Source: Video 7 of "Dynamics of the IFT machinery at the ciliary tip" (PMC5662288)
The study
The authors use live fluorescence imaging of the green alga Chlamydomonas reinhardtii to ask what happens to intraflagellar transport (IFT) trains and their motors at the flagellar tip. Many trains crowd there, so they use PhotoGate: a focused laser first bleaches the distal part of a flagellum, is switched off to let a chosen fluorescent particle enter, then is pulsed near the base (0.2 s in every 1 s) to bleach later arrivals.

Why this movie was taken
It follows kinesin-II, the motor that carries trains from base to tip. The strain is fla3::KAP-GFP, in which KAP, the non-motor subunit of kinesin-II, carries GFP (shown in white). One fluorescent KAP-GFP particle is let through unbleached. The cell is stuck to glass and imaged by total internal reflection illumination, single channel, at 10 frames per second, played in real time. The window is about 30 x 31 µm; scale bar 2 µm. A red line marks the gate position; cyan and magenta arrows mark particles the authors followed. No clock is printed.

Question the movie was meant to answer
What does a single KAP-GFP particle do after it enters the flagellum, including at and after the tip?

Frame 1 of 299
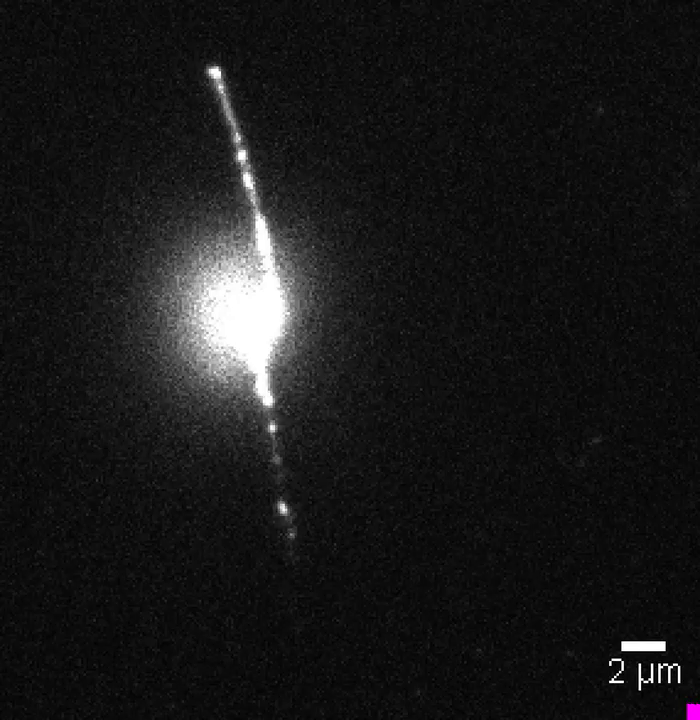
Kinesin-II is supplying two flagella from a large pool in and around the cell body of this *Chlamydomonas*. Each flagellum is a microtubule axoneme sheathed in membrane, and because it makes no protein of its own, its building blocks must be brought in from the cell body. In IFT generally, kinesin-II hauls trains of IFT complexes and cargo to the tip at roughly 2 µm/s. There the trains are remodelled, and dynein-1b drives them back. The motor must also return, either as a passenger on dynein-driven trains or by detaching and diffusing. Following one KAP-GFP particle past the tip should separate these: steady runs for the first, irregular wandering for the second.

At the start, KAP-GFP saturates the cell body, probably with some chloroplast autofluorescence added, and continues into both flagellar bases. The upper flagellum carries a nearly continuous signal with brighter puncta and a bright tip, consistent with many motors along the shaft and some gathered at the end. The lower flagellum holds only a few separate puncta and fades distally. It may already be partly bleached, carry fewer motors, or lift out of the thin TIRF field. No gate is marked yet, and a single frame cannot tell which puncta are moving, or which way.

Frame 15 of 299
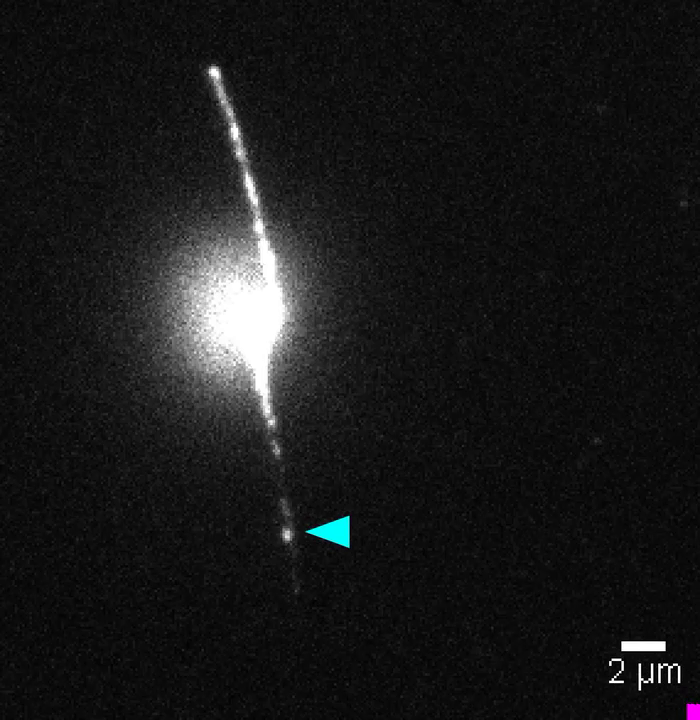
Kinesin-II is carrying the marked KAP-GFP particle outward along the lower flagellum, probably as part of an anterograde train. The particle advances about 1.3 µm in 0.5 s, roughly 2.5 µm/s, in fairly even steps and never visibly reverses, which fits motor-driven transport better than diffusion, although the run is short. The pace is close to the 2.2 µm/s usual for anterograde IFT in *Chlamydomonas* [PMC7652414]. A dimmer KAP-GFP spot that lay about 1.2 µm ahead is no longer separate once the particle reaches it, and the particle does not lose speed there.

A second punctum nearer the base also moves outward, at about 2.1 µm/s, while the cell body and the opposite tip stay put, so this is movement along the axoneme rather than cell gliding. Faint KAP-GFP now shows roughly 2.5 µm beyond the marked particle, so the flagellum continues past it and the motor has not yet reached the tip.

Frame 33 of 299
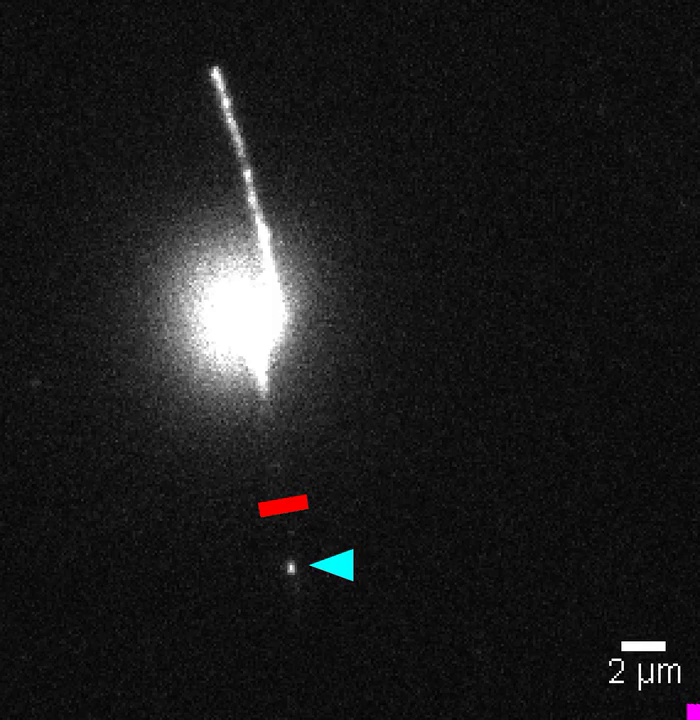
Kinesin-II keeps carrying the marked KAP-GFP particle toward the tip, and the gate has now isolated it. The particle advances about 1.5 µm in 0.6 s, an even 2.5 µm/s with no clear reversal. This persistence supports directed transport at the normal anterograde pace.

A gate pulse, whose glare briefly hides the cell, then removes the KAP-GFP puncta between the cell body and the marked particle, including a dim one trailing about 1.6 µm behind it. That dim punctum already lay about 0.7 µm past the gate line, so bleaching reaches somewhat beyond the line itself. The abrupt disappearance, while the opposite flagellum stays bright, points to bleached GFP rather than motors leaving; those motors are probably still there, unseen. The marked particle lay farther out, survives and moves on at the same pace, so the pulse did not visibly stop its transport. Faint signal ahead of it just before the pulse suggests it has not reached the tip.

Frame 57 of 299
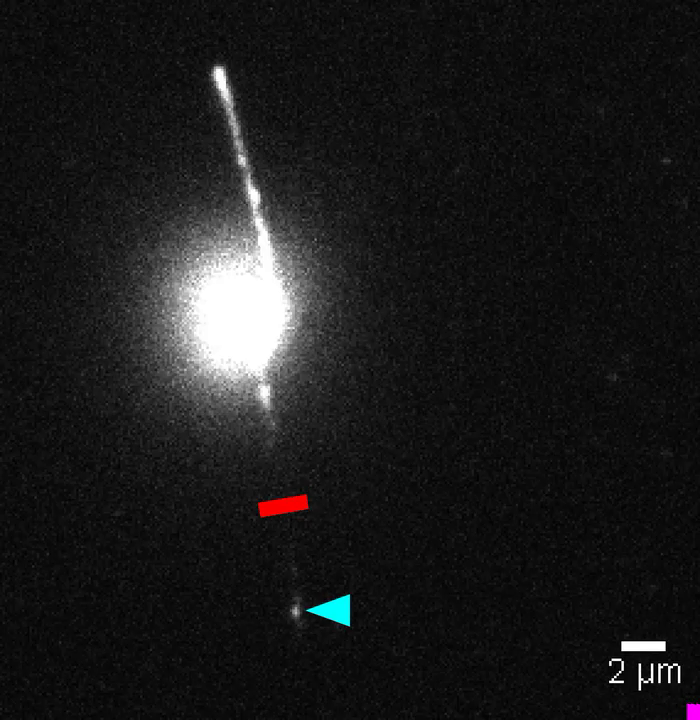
Kinesin-II is still carrying the marked KAP-GFP particle outward: it covers another 2 µm in 0.8 s, again about 2.5 µm/s, with no clear reversal. Nearly 5 µm of persistent outward movement at one steady speed since the start is hard to explain by diffusion and strengthens the case for a motor-driven anterograde train. The particle is now about as far from the cell body as the opposite flagellum is long, so it is probably nearing the tip, but it has not stopped.

Its signal weakens along the way. Photobleaching, loss of some KAP-GFP, or the flagellum rising out of the TIRF field could each do this.

Meanwhile, the cell body feeds new KAP-GFP into the flagellar base, where puncta emerge one after another. None is seen as a bright particle beyond the gate. At this speed a train needs about 2 s to cross the roughly 5 µm between the cell body and the gate, so a pulse every second should bleach each one on the way.

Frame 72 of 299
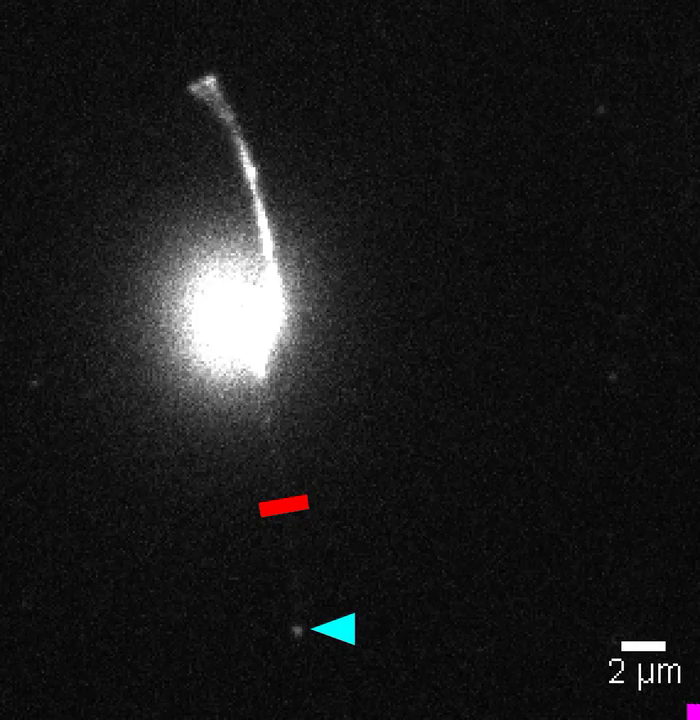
Kinesin-II carries the marked KAP-GFP particle a further 0.9 µm outward, probably to the end of its anterograde run. The particle keeps advancing at its former speed for about 0.4 s, then shows no clear movement in the last 0.1 s. That is too brief to tell arrival at the tip from a pause, but its position, at least as far out as the opposite flagellum is long, makes the tip likely. No return is visible. Its signal fades further, so bleaching, loss of some KAP-GFP or a rise of that end out of the TIRF field remains possible.

Another gate pulse removes the bright KAP-GFP puncta at the flagellar base, while the particle beyond it survives. Only faint signal has reappeared at the base by the end, so the distal particle remains effectively alone.

The ungated flagellum bends and sweeps its distal half sideways, showing that this part is not firmly held to the glass. Axonemal dyneins probably drive the bend. The tip's split, fan-like signal most likely reflects movement during the exposure, rather than motors redistributing there.

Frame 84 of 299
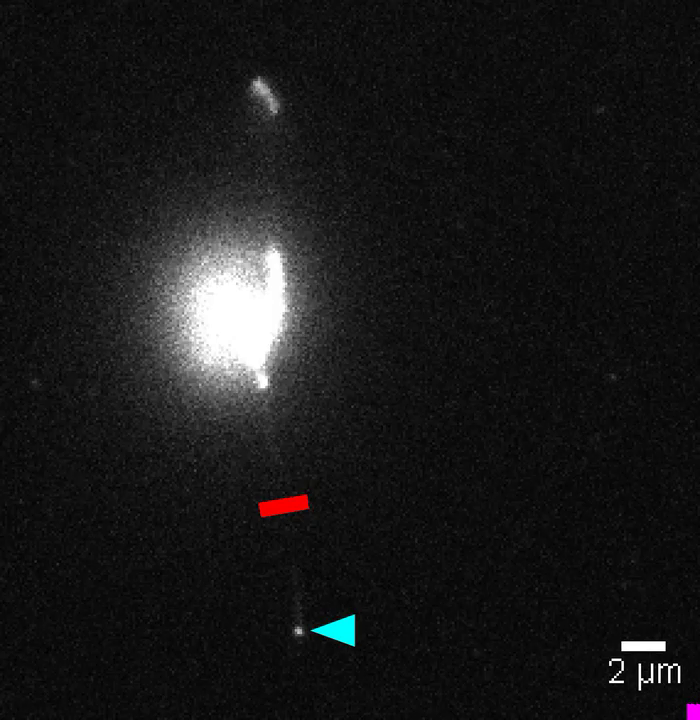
Kinesin-II has delivered the marked KAP-GFP to what is most likely the flagellar tip, where it now stays. The particle has held its position for about 0.5 s in all, long enough at its former speed to have covered over 1 µm, so arrival is now more likely than a brief pause. Its signal recovers, so its earlier dimming was not simply irreversible bleaching or KAP loss; that end of the flagellum probably lifted slightly and has settled back toward the glass. The same settling could explain a faint streak just behind the particle, although a little KAP-GFP spreading back along the shaft is also possible. There is no clear retrograde run.

The ungated flagellum keeps bending: its middle fades within about 0.3 s while base and tip stay bright. This is probably the shaft arching out of the TIRF field, with the tip still near the glass, rather than motors leaving.

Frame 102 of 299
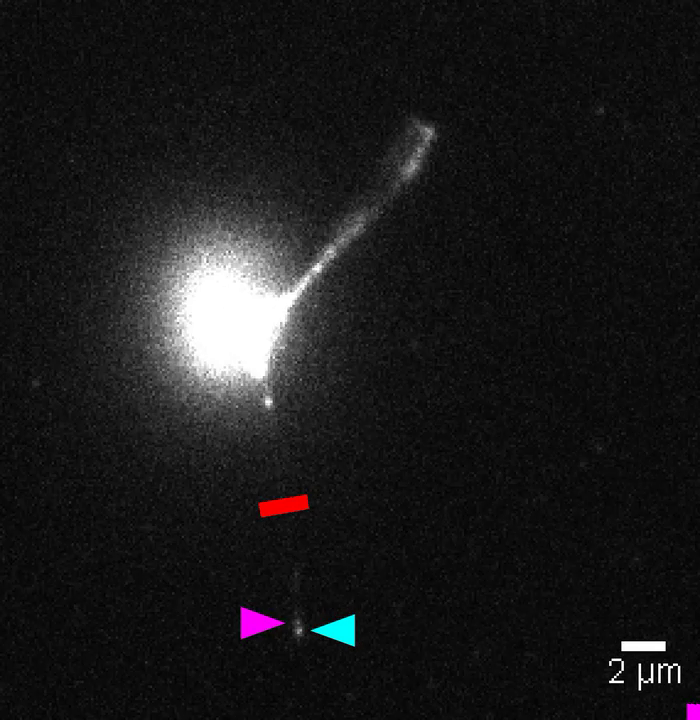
Kinesin-II is probably beginning to separate at the tip. After holding a single position for about 0.5 s more, the KAP-GFP signal lengthens toward the base, and a second spot is marked about 0.4 µm behind the first. The original spot is dimmer than before, as expected if the motors it carried are dividing into groups, although bleaching also contributes. The new spot shows no clear run yet, so neither diffusion nor dynein-driven return can be inferred. Faint KAP-GFP lies along the shaft about 2 µm behind it and could be motor that left earlier or was never fully bleached.

At the base, a bright KAP-GFP punctum advances outward by about 0.9 µm in 0.6 s, roughly 1.5 µm/s. Its positions before and after a gate pulse line up, so it probably escaped bleaching, lying close to the cell body and far from the gate; a quick replacement is also possible.

The ungated flagellum regains KAP-GFP signal along its middle, supporting the earlier arching explanation, then swings sharply aside, blurring as it moves.

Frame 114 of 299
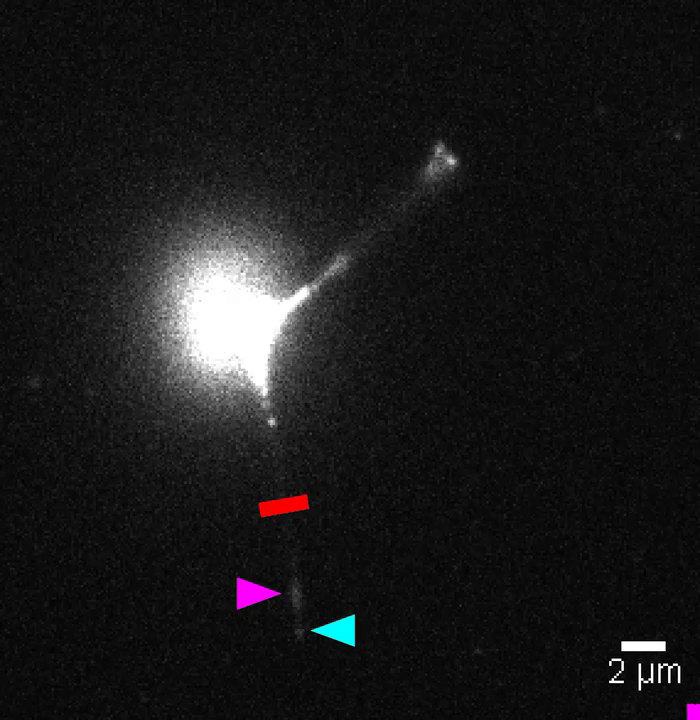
Kinesin-II is leaving the tip in part: much of the KAP-GFP moves back toward the base while the rest stays behind, about 1.5 s after arrival. The gap between the two marked signals grows from about 0.4 to 1.7 µm, but unevenly. The proximal one barely moves at first, separates to 0.9 µm, then jumps a further 0.8 µm within 0.1 s and appears as a streak. In the same step the tip spot drops to about a third of its brightness, which points to motors departing more than to bleaching or focus. A jump of about 8 µm/s exceeds the 3.6 µm/s of dynein-driven retrograde IFT [PMC7652414] and fits motors that have detached and are diffusing, blurred within an exposure. One short excursion cannot decide, because faint signal already lay farther back.

At the base, a KAP-GFP punctum advances another 0.9 µm in 0.4 s, about 2.3 µm/s, with a dimmer one behind it. This is close to the marked particle's outward pace, as expected if both ride ordinary anterograde trains. The ungated flagellum's outer shaft fades again while its tip stays bright, probably another arch.

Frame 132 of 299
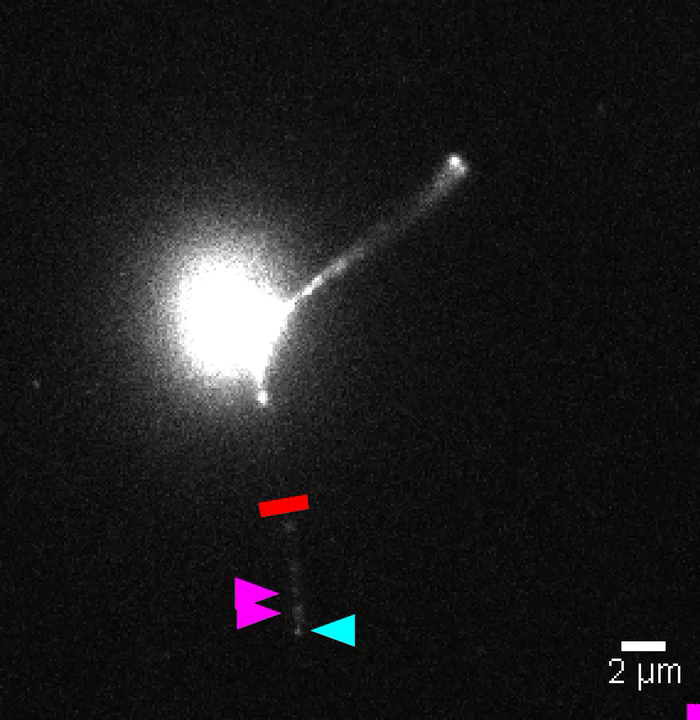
Kinesin-II is leaving the tip in separate portions, and their movement in opposite directions now favors diffusion over dynein-driven return. The first KAP-GFP group moves baseward until it is about 2.8 µm from the tip. A second appears about 1.3 µm from the tip soon after the gate pulse and drifts tipward, to about 0.8 µm. A motor riding a retrograde train should keep heading for the base. The first group is then marked about 1 µm closer to the tip only 0.1 s later, but faint signal also remains near 3 µm, so this may be two spots rather than one that turned. The weak signal persisting at the tip suggests that one arriving train carried several motors, released at different times.

The pulse also removes the basal punctum, and the cell body supplies a new one within about 0.4 s. Faint KAP-GFP just beyond the gate, 4 to 5 µm from the tip, could be diffusing motor or an incompletely bleached entrant. The ungated flagellum briefly curls and blurs, then straightens with its tip still bright.

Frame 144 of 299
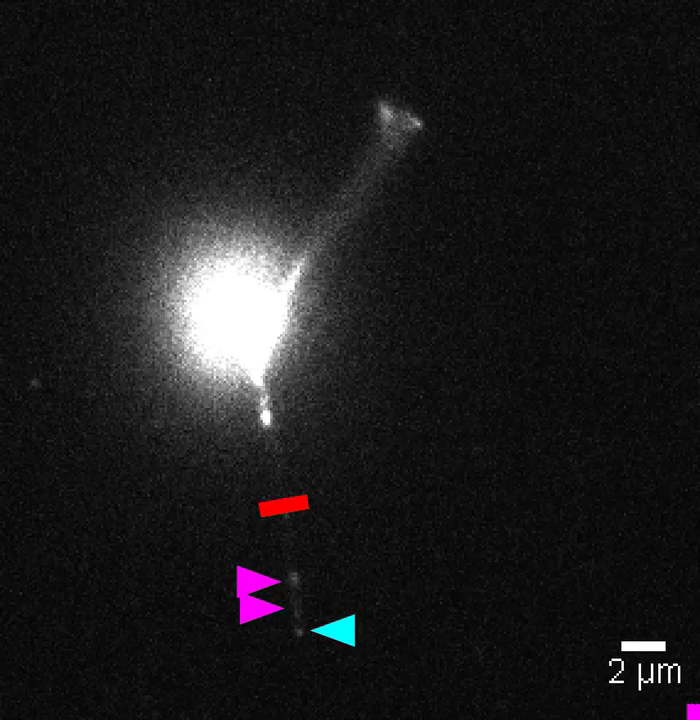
Kinesin-II released near the tip is still wandering along the flagellum rather than returning in a steady run, which strengthens the case for diffusion. The farther KAP-GFP group lies about 2.7 to 2.9 µm from the tip, then drifts about 0.4 µm tipward over the last 0.2 s. The second group only shifts back and forth, about 0.8 to 1.2 µm from the tip. A shared retrograde train would carry both groups baseward together, by more than 1 µm in these 0.4 s. Steps of a few tenths of a micrometre per 0.1 s imply a diffusion coefficient somewhere between about 0.3 and 1 µm²/s, though a few faint steps give only a crude estimate. A weak tip signal persists, so probably not all of the motor has left.

Meanwhile, the cell body keeps loading the flagellum: the basal punctum advances about 1 µm in 0.4 s, roughly 2.4 µm/s, matching the anterograde pace seen earlier, and another emerges behind it.

The ungated flagellum swings its distal end about 3 µm, its tip signal doubling probably through motion during exposure.

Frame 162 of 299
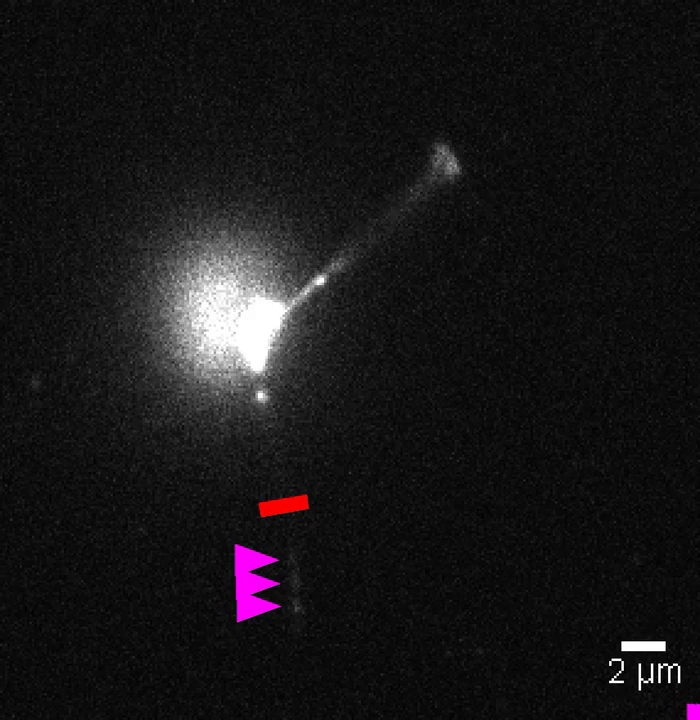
Kinesin-II appears to finish leaving the tip, about 3 s after the particle arrived, with its motors dispersed into at least three groups. The first KAP-GFP group reaches about 3.0 µm from the tip, slips back to 2.2 µm, then is marked at 3.3 µm. The second nears the tip at about 0.6 µm, then wanders out to 2.2 µm. The remaining tip spot fades within about 0.2 s while a third group appears about 0.9 µm away, so the last motors probably detached too, although the signal is close to background. All three shift baseward in the last 0.1 s, but by unequal amounts (about 1.1, 0.8 and 0.2 µm). The largest would be far too fast for dynein, which argues against one shared retrograde train and fits diffusion, or faint spots exchanging identities.

The gate pulse removes the basal punctum, and the cell body sends in another almost at once; it moves outward at roughly 1.2 µm/s. The ungated flagellum straightens, and a punctum near its base advances at about 2.2 µm/s, so anterograde transport runs at a similar pace with and without the gate laser.

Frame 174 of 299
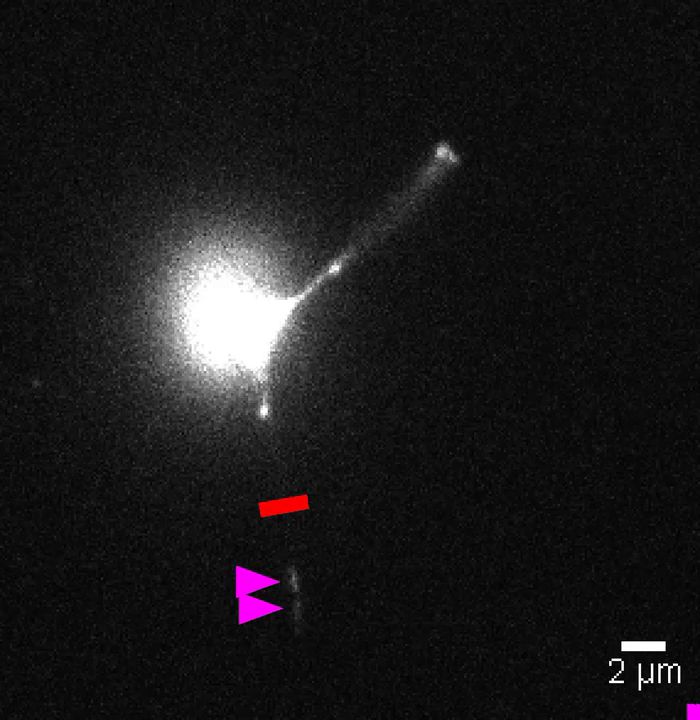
Released kinesin-II is still being exchanged back and forth in the outer flagellum, with no group committing to a return run. The farthest KAP-GFP group holds about 3.3 µm from the tip for 0.2 s, then falls back to roughly 2.3 µm. The middle group first drifts baseward, and the tipmost one stays within about 1.2 µm of the end. The last interval's shared baseward shift therefore did not continue, which further weakens dynein-driven return and favors diffusion. The marked groups go from three to two, back to three and then two, so they probably overlap or pass each other. Individual identities are now uncertain, and none has visibly reached the base.

Anterograde supply continues meanwhile. The basal punctum of the gated flagellum moves about 0.7 µm outward in 0.4 s; a second emerges just behind it, then is no longer separate, perhaps having merged with it. The ungated flagellum's proximal punctum advances about 0.8 µm, near 2 µm/s. Directed outward motion and irregular wandering thus occur at the same time in this one cell.

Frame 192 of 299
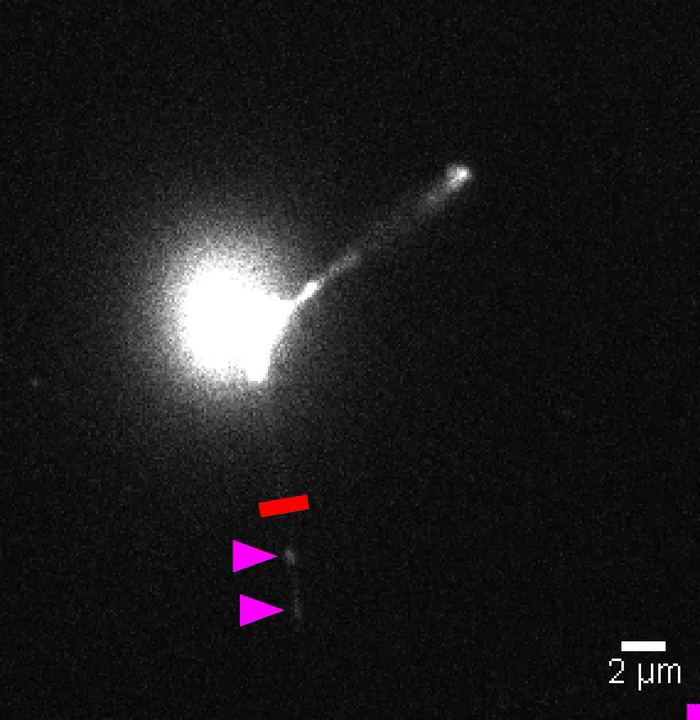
Released kinesin-II keeps wandering, while its farthest portion works back toward the base in an uneven advance. That KAP-GFP group goes from about 2.3 to 3.1 µm from the tip in 0.3 s, stalls for 0.1 to 0.2 s, then reaches 3.5 µm. The net pace, about 2 µm/s, is below the 3.6 µm/s of retrograde IFT in *Chlamydomonas* [PMC7652414], but not by enough to exclude dynein from this stretch alone. Signals nearer the tip move differently: one is marked about 1.3 µm nearer the tip within 0.1 s, too fast for any IFT motor, and the tipmost reaches the end before drifting back. Such independent, two-way motion supports diffusion, although the marked groups change between two and three, so identities remain uncertain.

The gate pulse removes the basal punctum, and no distinct replacement emerges in the next 0.4 s; perhaps train entry has paused briefly. The cell still loads the ungated flagellum, where a bright new KAP-GFP punctum emerges and moves outward at about 1.2 µm/s.

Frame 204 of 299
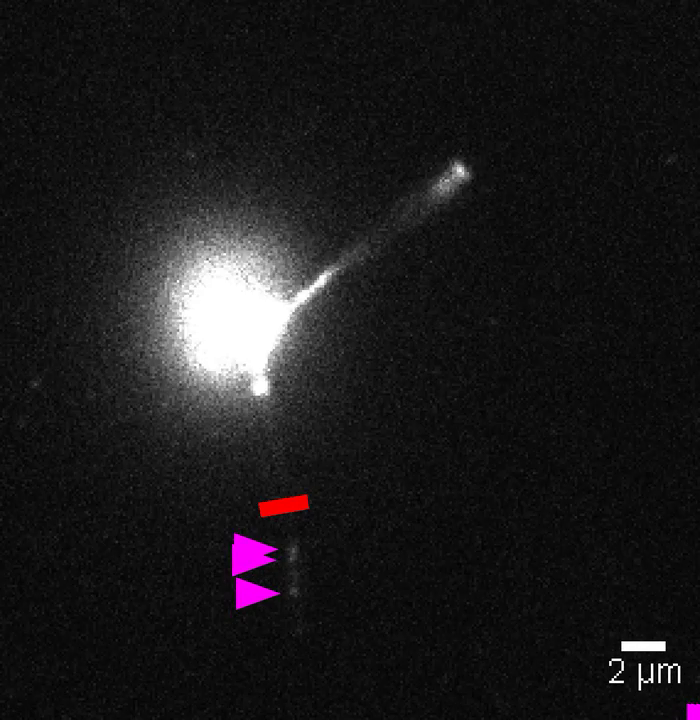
Released kinesin-II has spread through the outer flagellum as three, momentarily four, KAP-GFP groups, none committed to a run home. The farthest shifts between about 3.5 and 3.9 µm from the tip, advancing baseward, slipping back and advancing again, for a net gain of only about 0.3 µm in 0.4 s, where a dynein-driven train would cover more than 1 µm. The tipmost marked group moves from about 1.0 to 1.8 µm from the tip, with a brief reversal. Only weak signal shows at the tip itself, so the motors have not gathered there again; diffusion still explains this best. The several spots suggest that the arriving train carried several motors, although incompletely bleached motor could contribute. The fourth is separate for only about 0.1 s and could be noise or a passing overlap.

At the base, bright KAP-GFP emerges from the cell-body signal, advancing roughly 1.3 µm/s. The earlier gap in entry was therefore temporary. The ungated flagellum's proximal signal also extends outward, so anterograde loading continues on both sides.

